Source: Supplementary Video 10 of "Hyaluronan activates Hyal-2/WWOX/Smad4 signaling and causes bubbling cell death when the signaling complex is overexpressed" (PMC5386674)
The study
The authors treat cultured cells with hyaluronan (HA), a large extracellular sugar polymer, and test which intracellular proteins interact in response, including the tumour suppressor WWOX.

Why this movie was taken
It is one of a series of time-lapse three-protein FRET recordings. DU145 human prostate cancer cells were transiently transfected with ECFP-IκBα, EGFP-ERK and DsRed-monomer-WWOX, cultured overnight, then given HA (25 μg/ml). Energy passing from ECFP to EGFP to DsRed is read as interaction of the three proteins. The legend calls the data FRETc (FRET concentration); the colour bar is labelled DeltaF/F [Pixel], from -1 (black) to 64,535 (pale yellow). Single panel, no bright-field overlay. Circles mark ROI 1 (red), ROI 2 (green) and ROI 3 (yellow). The legend states one picture per 20 min; the printed clock is overprinted and hard to read. Scale bar 50 µm. The authors warn that floating dead cells can give false signal in these videos.

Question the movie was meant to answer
Does the three-protein FRET signal change over time after HA, and if so where?

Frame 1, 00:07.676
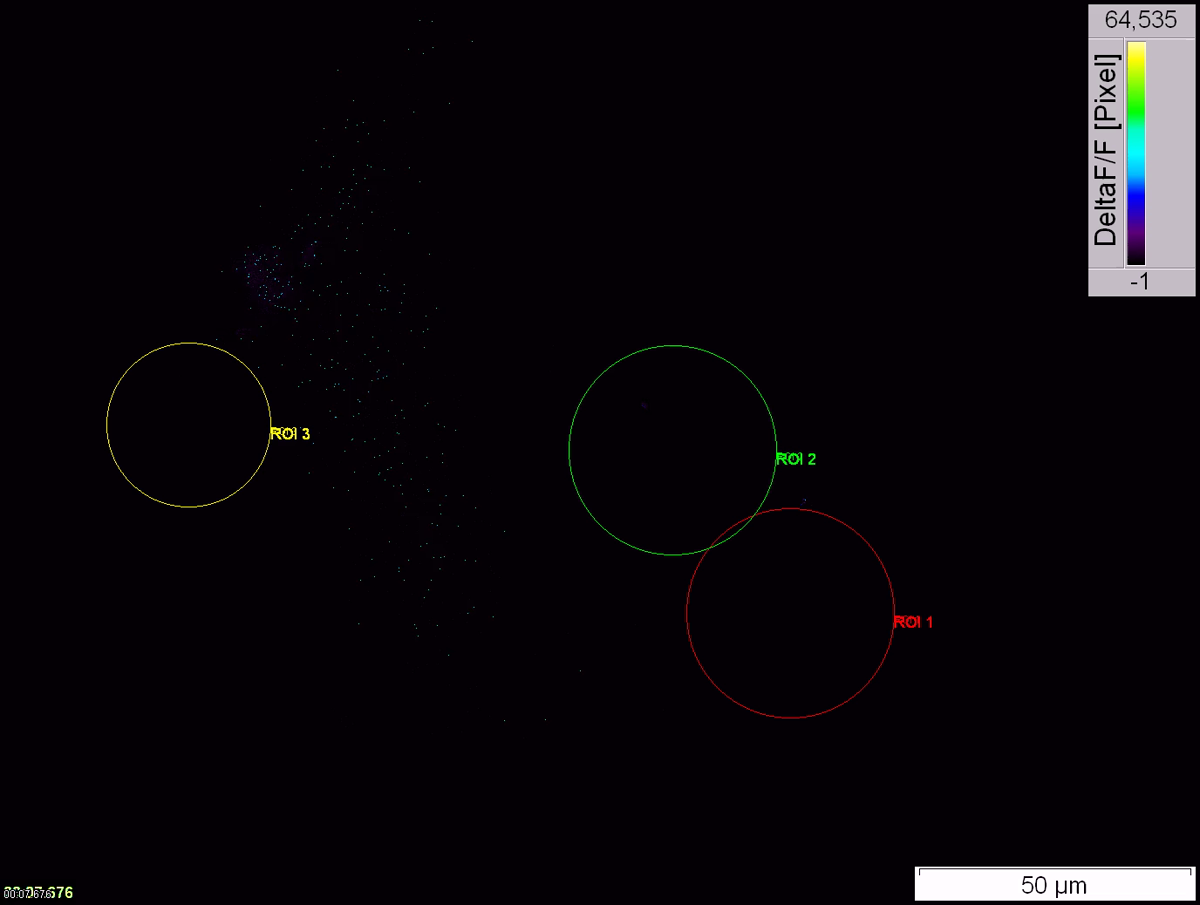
These DU145 prostate cancer cells carry three tagged proteins that can meet in the cytoplasm. IκBα normally holds NF-κB there, ERK is a kinase that relays growth and stress signals, and WWOX is a tumour suppressor with WW domains that bind partner proteins. In other work, HA acts at the cell surface through receptors such as CD44, which can activate ERK, and through Hyal-2, which has been linked to WWOX. The experiment asks whether HA brings the three proteins together or separates them. Energy passes between neighbouring tags only within about 10 nm, so a sustained signal would suggest a shared complex, although overexpression and spectral bleed-through can mimic one.

At this first time point the cells show almost no three-protein association. All three ROIs are essentially empty, and the only faint diffuse signal is a patch roughly 10 µm across near ROI 3, probably part of one transfected cell or a rounded cell. The scattered points running past it over about 100 µm are isolated pixels, more like noise from dim fluorescence than complexes filling a cytoplasm. Without bright-field, a dark area could hold untransfected cells, cells whose proteins are apart, or no cells. Whether HA has already been added is not shown.

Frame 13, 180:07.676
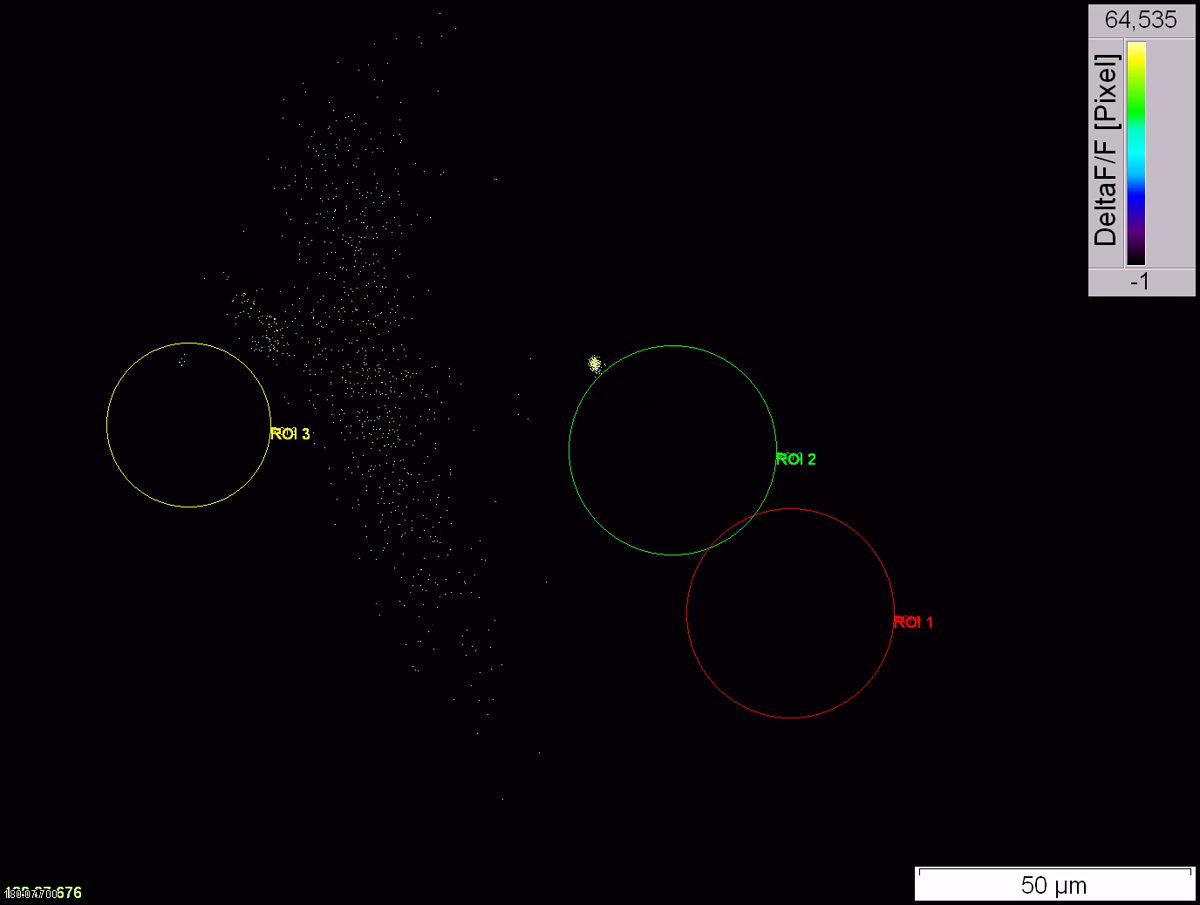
The DU145 cells show a wider but still weak three-protein FRET signal, and most of that rise probably does not come from the proteins meeting. The scattered points nearly vanished at 15 min, came back in one step between 30 and 45 min at three to four times their starting number, then held level to 180 min within the same elongated territory about 25 µm wide and over 100 µm long. A similar near-blank picture followed by a single jump occurs early in the paper's recordings with the tags alone and with mutant WWOX, so signal calculation or display is a likelier cause than complexes forming. I earlier called these points noise; single points rarely recur, but the territory is stable, so they may be noise sampled from real dim fluorescence, perhaps several cells in a row.

The clearest new event is a compact, intense focus about 2–3 µm across at the edge of ROI 2, where faint specks had appeared from about 120 min. It is far smaller than a cell, so it could be a local cluster of the proteins, a vesicle or a dead-cell fragment; persistence will help decide. The patch near ROI 3 fades and returns in shifted positions, so it shows no clear trend. Without an untreated control, HA cannot be assigned as the cause.

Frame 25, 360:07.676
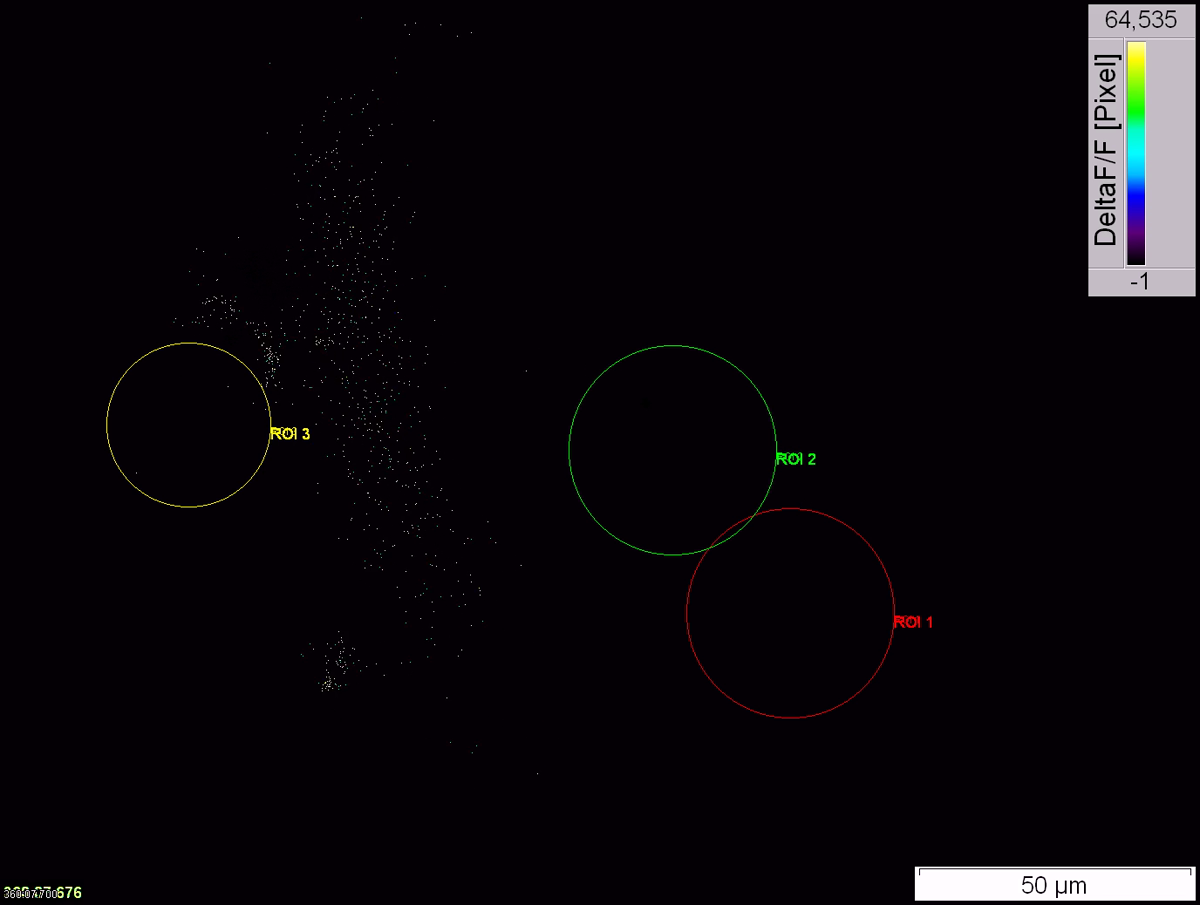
The transfected DU145 cells still show no broad three-protein association. The elongated territory flickers in density but does not fill in, so its weak signal reports no sustained rise in IκBα–ERK–WWOX complexes. The intense focus beside ROI 2 was gone within about 30 min, and only a few specks returned briefly. This brevity favours a drifting dead-cell fragment or a vesicle leaving focus over a stable signalling complex, although rapid disassembly remains possible.

The patch near ROI 3 now looks more persistent than I first judged: it has resolved into two clusters, whose separation has grown from about 8 to 13 µm. They may be parts of one cell changing shape, or two cells. Beside the lower end of the long territory, a new cluster emerged faintly by about 300 min and strengthened to roughly 10 µm across. It could be a cell gaining local association, a migrating cell or settling debris. The ROIs remain essentially empty.

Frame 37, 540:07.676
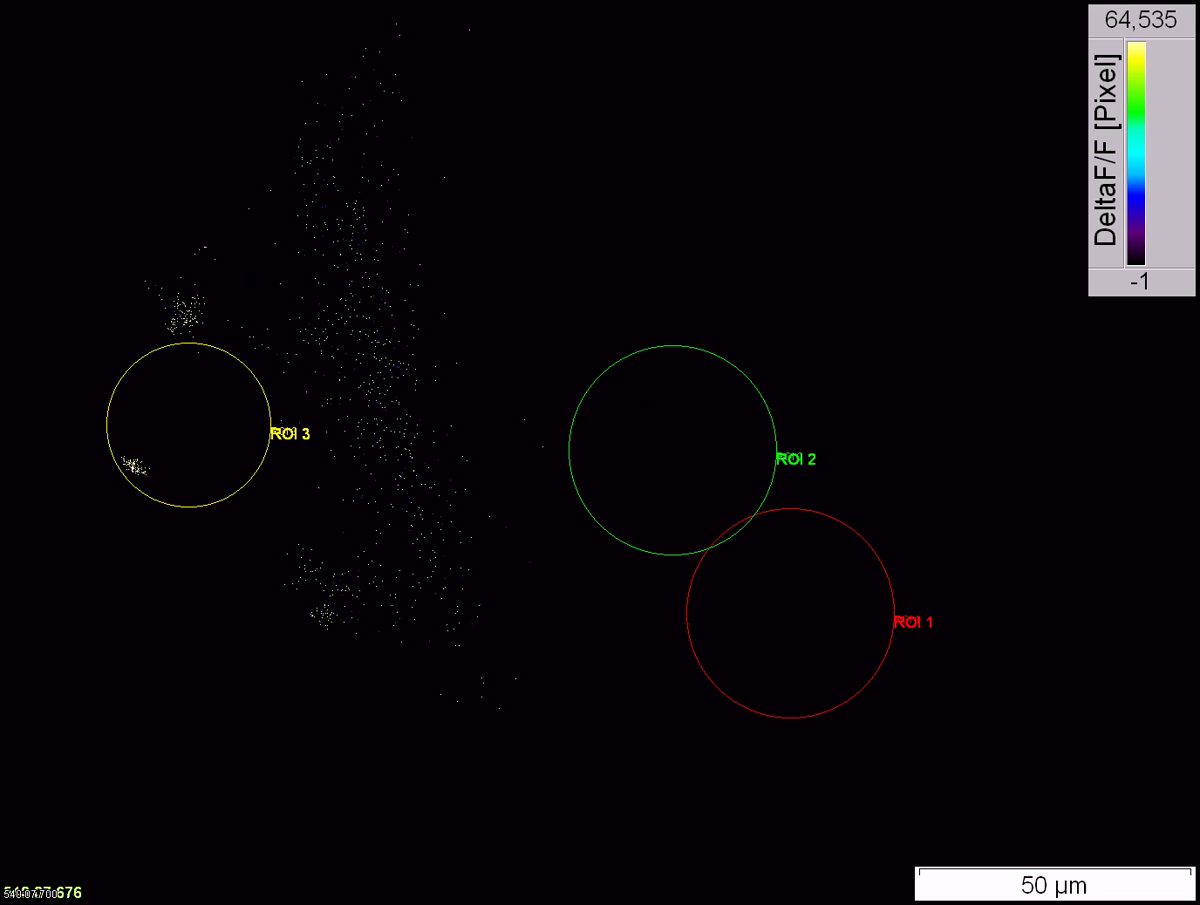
The DU145 cells show local changes rather than a shared rise in IκBα–ERK–WWOX association. The lower cluster moved about 15 µm toward the long territory during the first half of the interval, then stalled beside it, after peaking early and spreading into a weaker patch. The pace, roughly 10 µm per hour, fits a migrating cell stopping at its neighbours better than settling debris, though without bright-field this remains a guess. In contrast, a dense cluster about 5–6 µm across flashed below the long territory at 525 min and was absent 15 min before and after. Something that arrives and leaves this quickly is most likely a floating dead cell or fragment, which the authors warn can give false signal.

Near ROI 3, the cluster closer to the long territory faded while its partner shifted a few micrometres away, becoming compact and stronger. This could be one cell contracting or two cells diverging in signal. Inside ROI 3, specks flickered at one fixed spot, then brightened late into a focus about 5 µm across, the first clear signal inside any ROI. Its fixed position argues against freely floating debris, but concentrated protein in a rounding or dying cell could look the same. The long territory shows no sustained gain.

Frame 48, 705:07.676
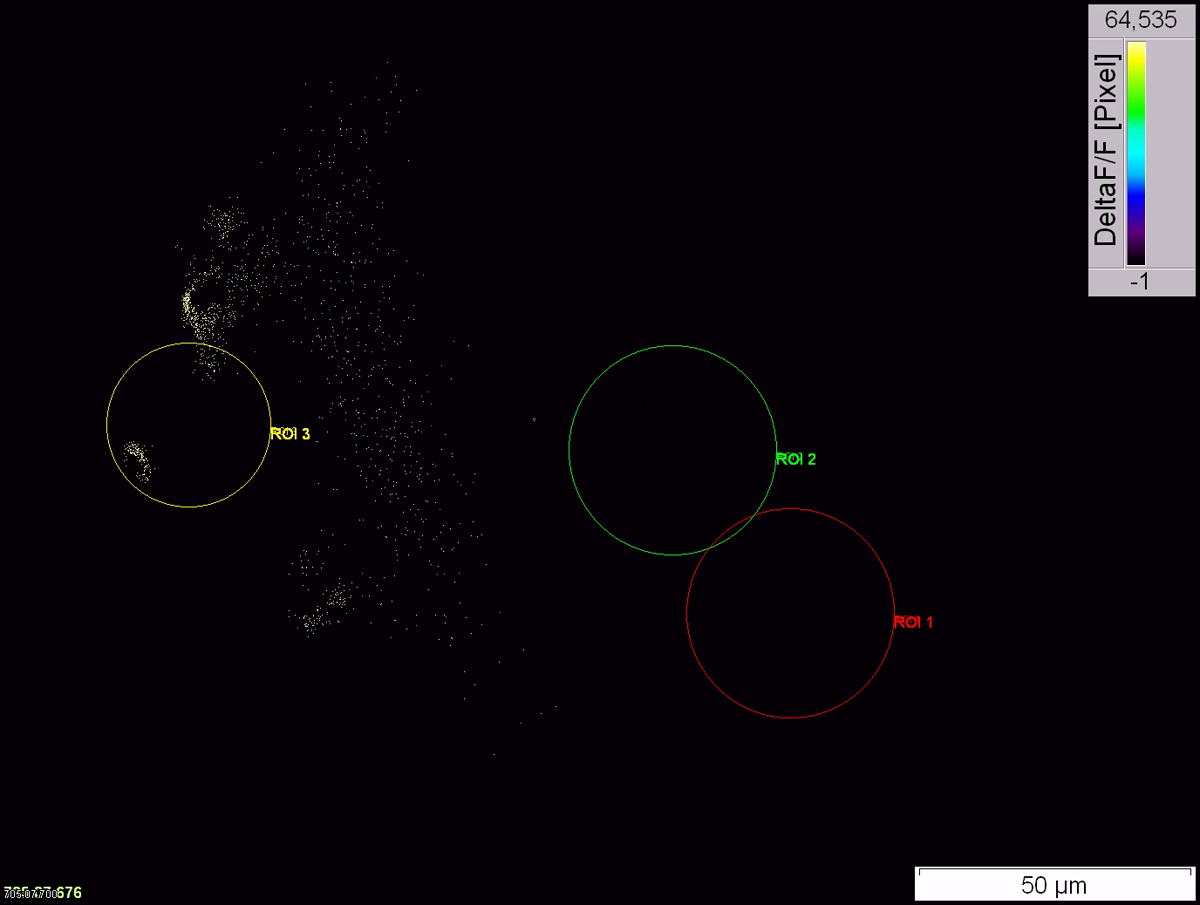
One cell beside ROI 3 now shows the clearest IκBα–ERK–WWOX signal so far, but the response stays local. Its compact cluster brightened until about 600 min, then opened by 630 min into a partial ring around a dark centre about 5 µm wide. The signal then extended toward the long territory and slightly into ROI 3, leaving a strong rim on the outer side. This suggests a contracted cell spreading again, with its tagged proteins in cytoplasm around a nucleus or vacuole; the hole is small for a DU145 nucleus. The early brightening may reflect proteins packed into a thicker cell rather than more complexes. The upper cluster has returned and nearly joins the ring, so either one cell or two touching cells remains possible.

The focus inside ROI 3 also brightened, then stretched into an arc about 8 µm long. Its persistence favours an attached cell, healthy or dying. The long territory shows no sustained gain, and ROIs 1 and 2 remain empty, so this is no uniform HA response.

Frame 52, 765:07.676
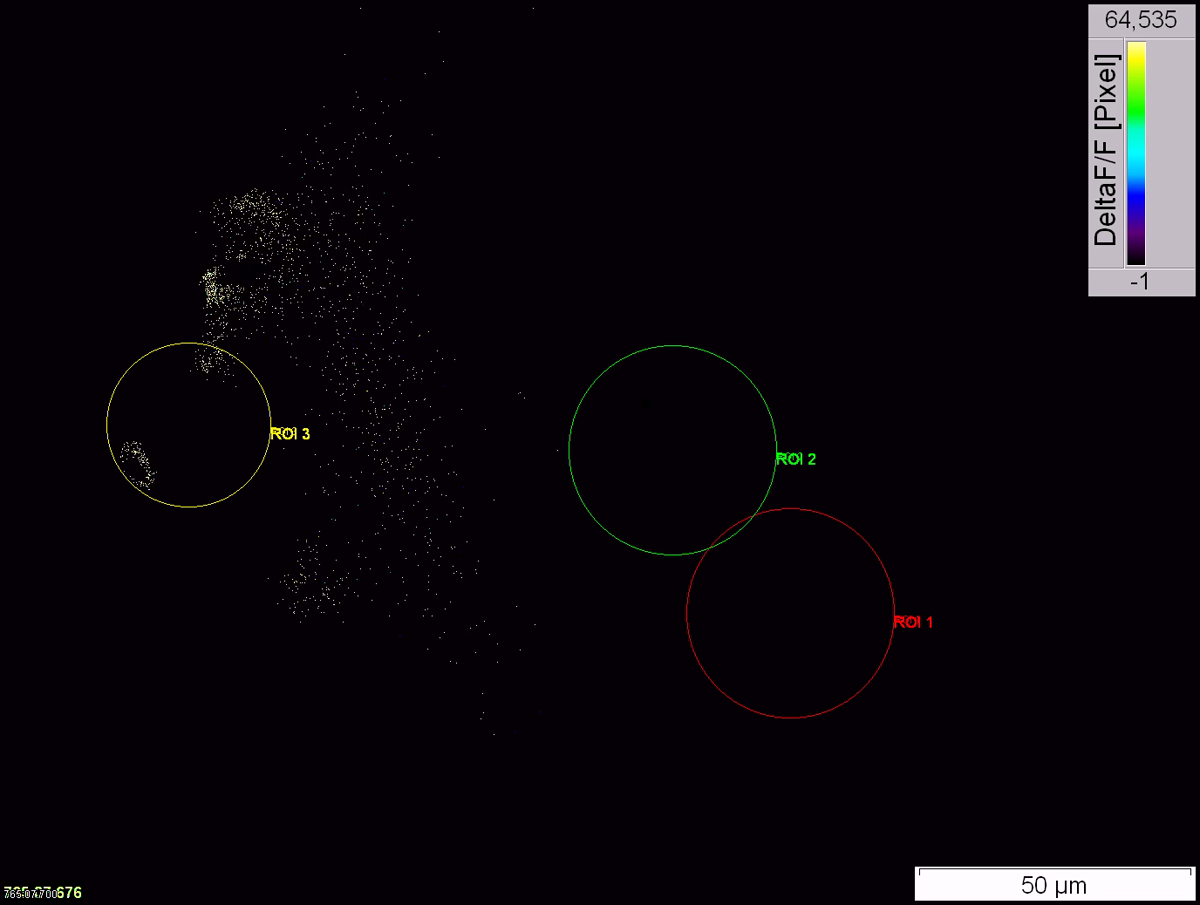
The body beside ROI 3 spreads further, so the IκBα–ERK–WWOX signal covers more area instead of simply growing stronger. The upper cluster widened and joined the ring along the side facing the long territory, making one outline about 35 µm long around a small dark gap. The rounded DU145 cells in the bright-field view of another recording from this series are only about 15–20 µm wide, so two touching cells fit at least as well as one well-spread cell. The bright outer rim shifted about 5 µm inward and upward, while the weak tail in ROI 3 stayed put, as if that end were still attached while the cell body moved. The overall increase at the last time point may partly be frame-to-frame flicker.

The arc inside ROI 3 held its position and partly closed into a narrow loop, which supports an attached structure with signal at its edge, healthy or dying. The lower cluster only changed shape, and ROIs 1 and 2 stayed empty, so the response remains local.

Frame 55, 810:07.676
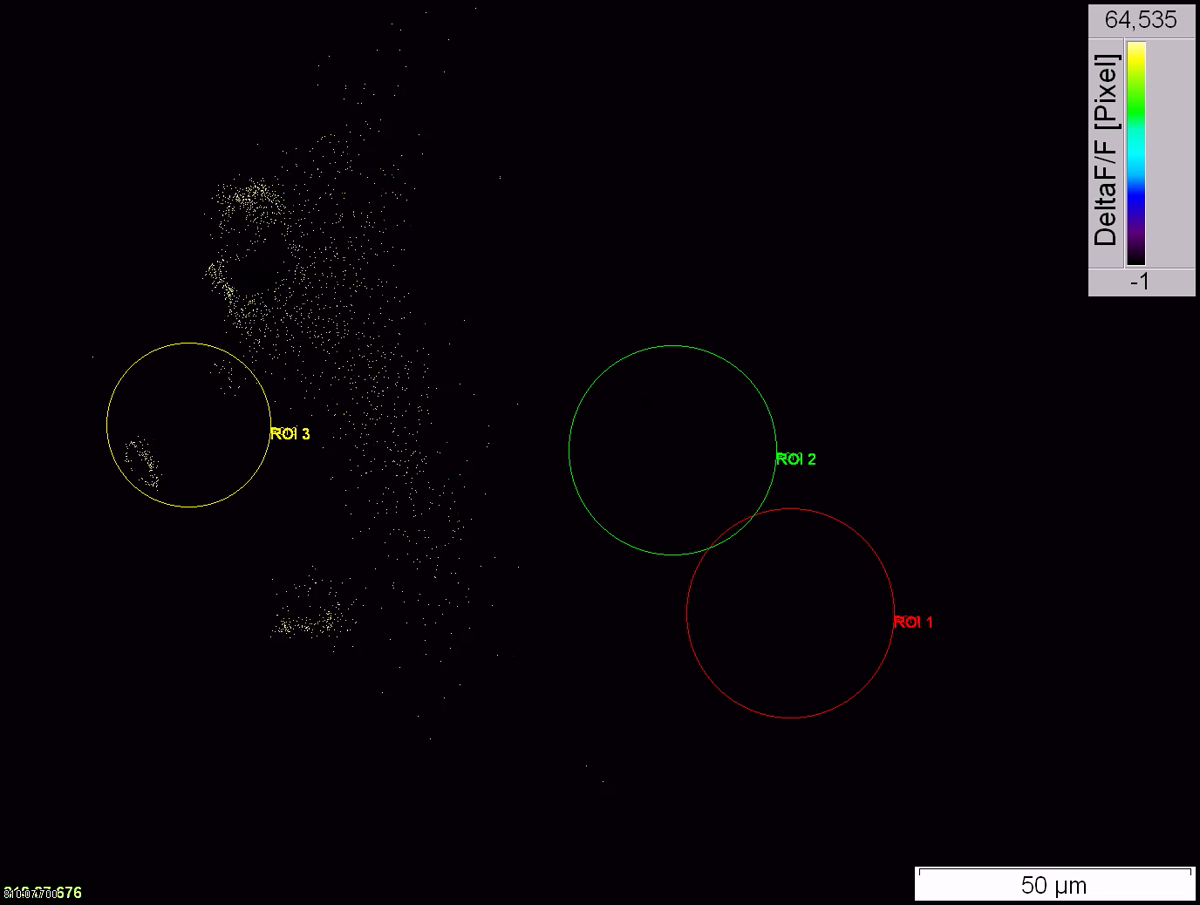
The cell beside ROI 3 probably keeps spreading around its nucleus, so the IκBα–ERK–WWOX signal thins and redistributes rather than rising. The dark centre widened to roughly 10 µm and is ringed by signal, with a sharp rim along the outer side. I earlier called the hole small for a DU145 nucleus; at this size a nucleus is plausible, although a vacuole or two cells meeting around a gap could look similar. The tail in ROI 3 separated from the ring, faded and shifted a few micrometres toward the long territory. This suggests that the end I thought was attached is retracting or thinning.

The lower cluster moved about 6 µm away from ROI 3, mostly in the last 30 min, and concentrated into a band on its forward side. This fits a migrating cell with signal near its leading edge, though drifting debris remains possible.

The loop in ROI 3 persists without a clear trend. The long territory dimmed and then recovered, within its usual flicker, and ROIs 1 and 2 stay empty.

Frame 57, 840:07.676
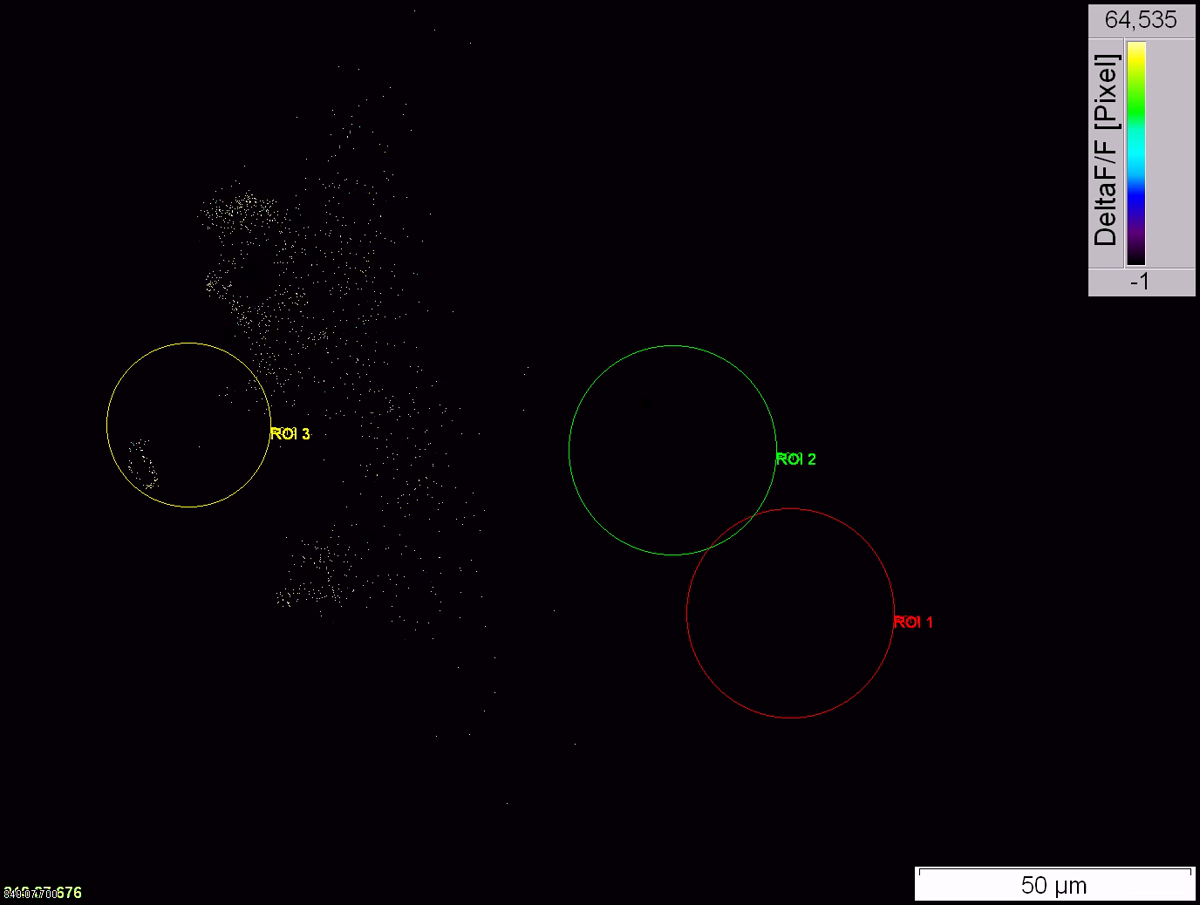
The cell beside ROI 3 keeps reshaping, and its IκBα–ERK–WWOX signal spreads out rather than building up. The dense outer rim persisted at first, then by 840 min broke down to a small focus at one corner, while the upper cap widened outward and the lower body reached the edge of ROI 3. The dark centre remains, less sharply bounded. The tail in ROI 3 is now only a few specks, which supports retraction or thinning. Fewer signal pixels could mean dispersing complexes, but the long territory also became sparser, so thinner cytoplasm or a general dip in detection fits as well.

The lower cluster reversed, moving about 5 µm back toward ROI 3 at a steady pace as its band weakened. The band now trails, so I withdraw the leading-edge reading; a cell shifting back and forth, or loosely attached debris, is more likely. The ring cell shifted slightly the opposite way, which argues against stage drift.

The loop in ROI 3 stayed in place, and ROIs 1 and 2 remain empty.

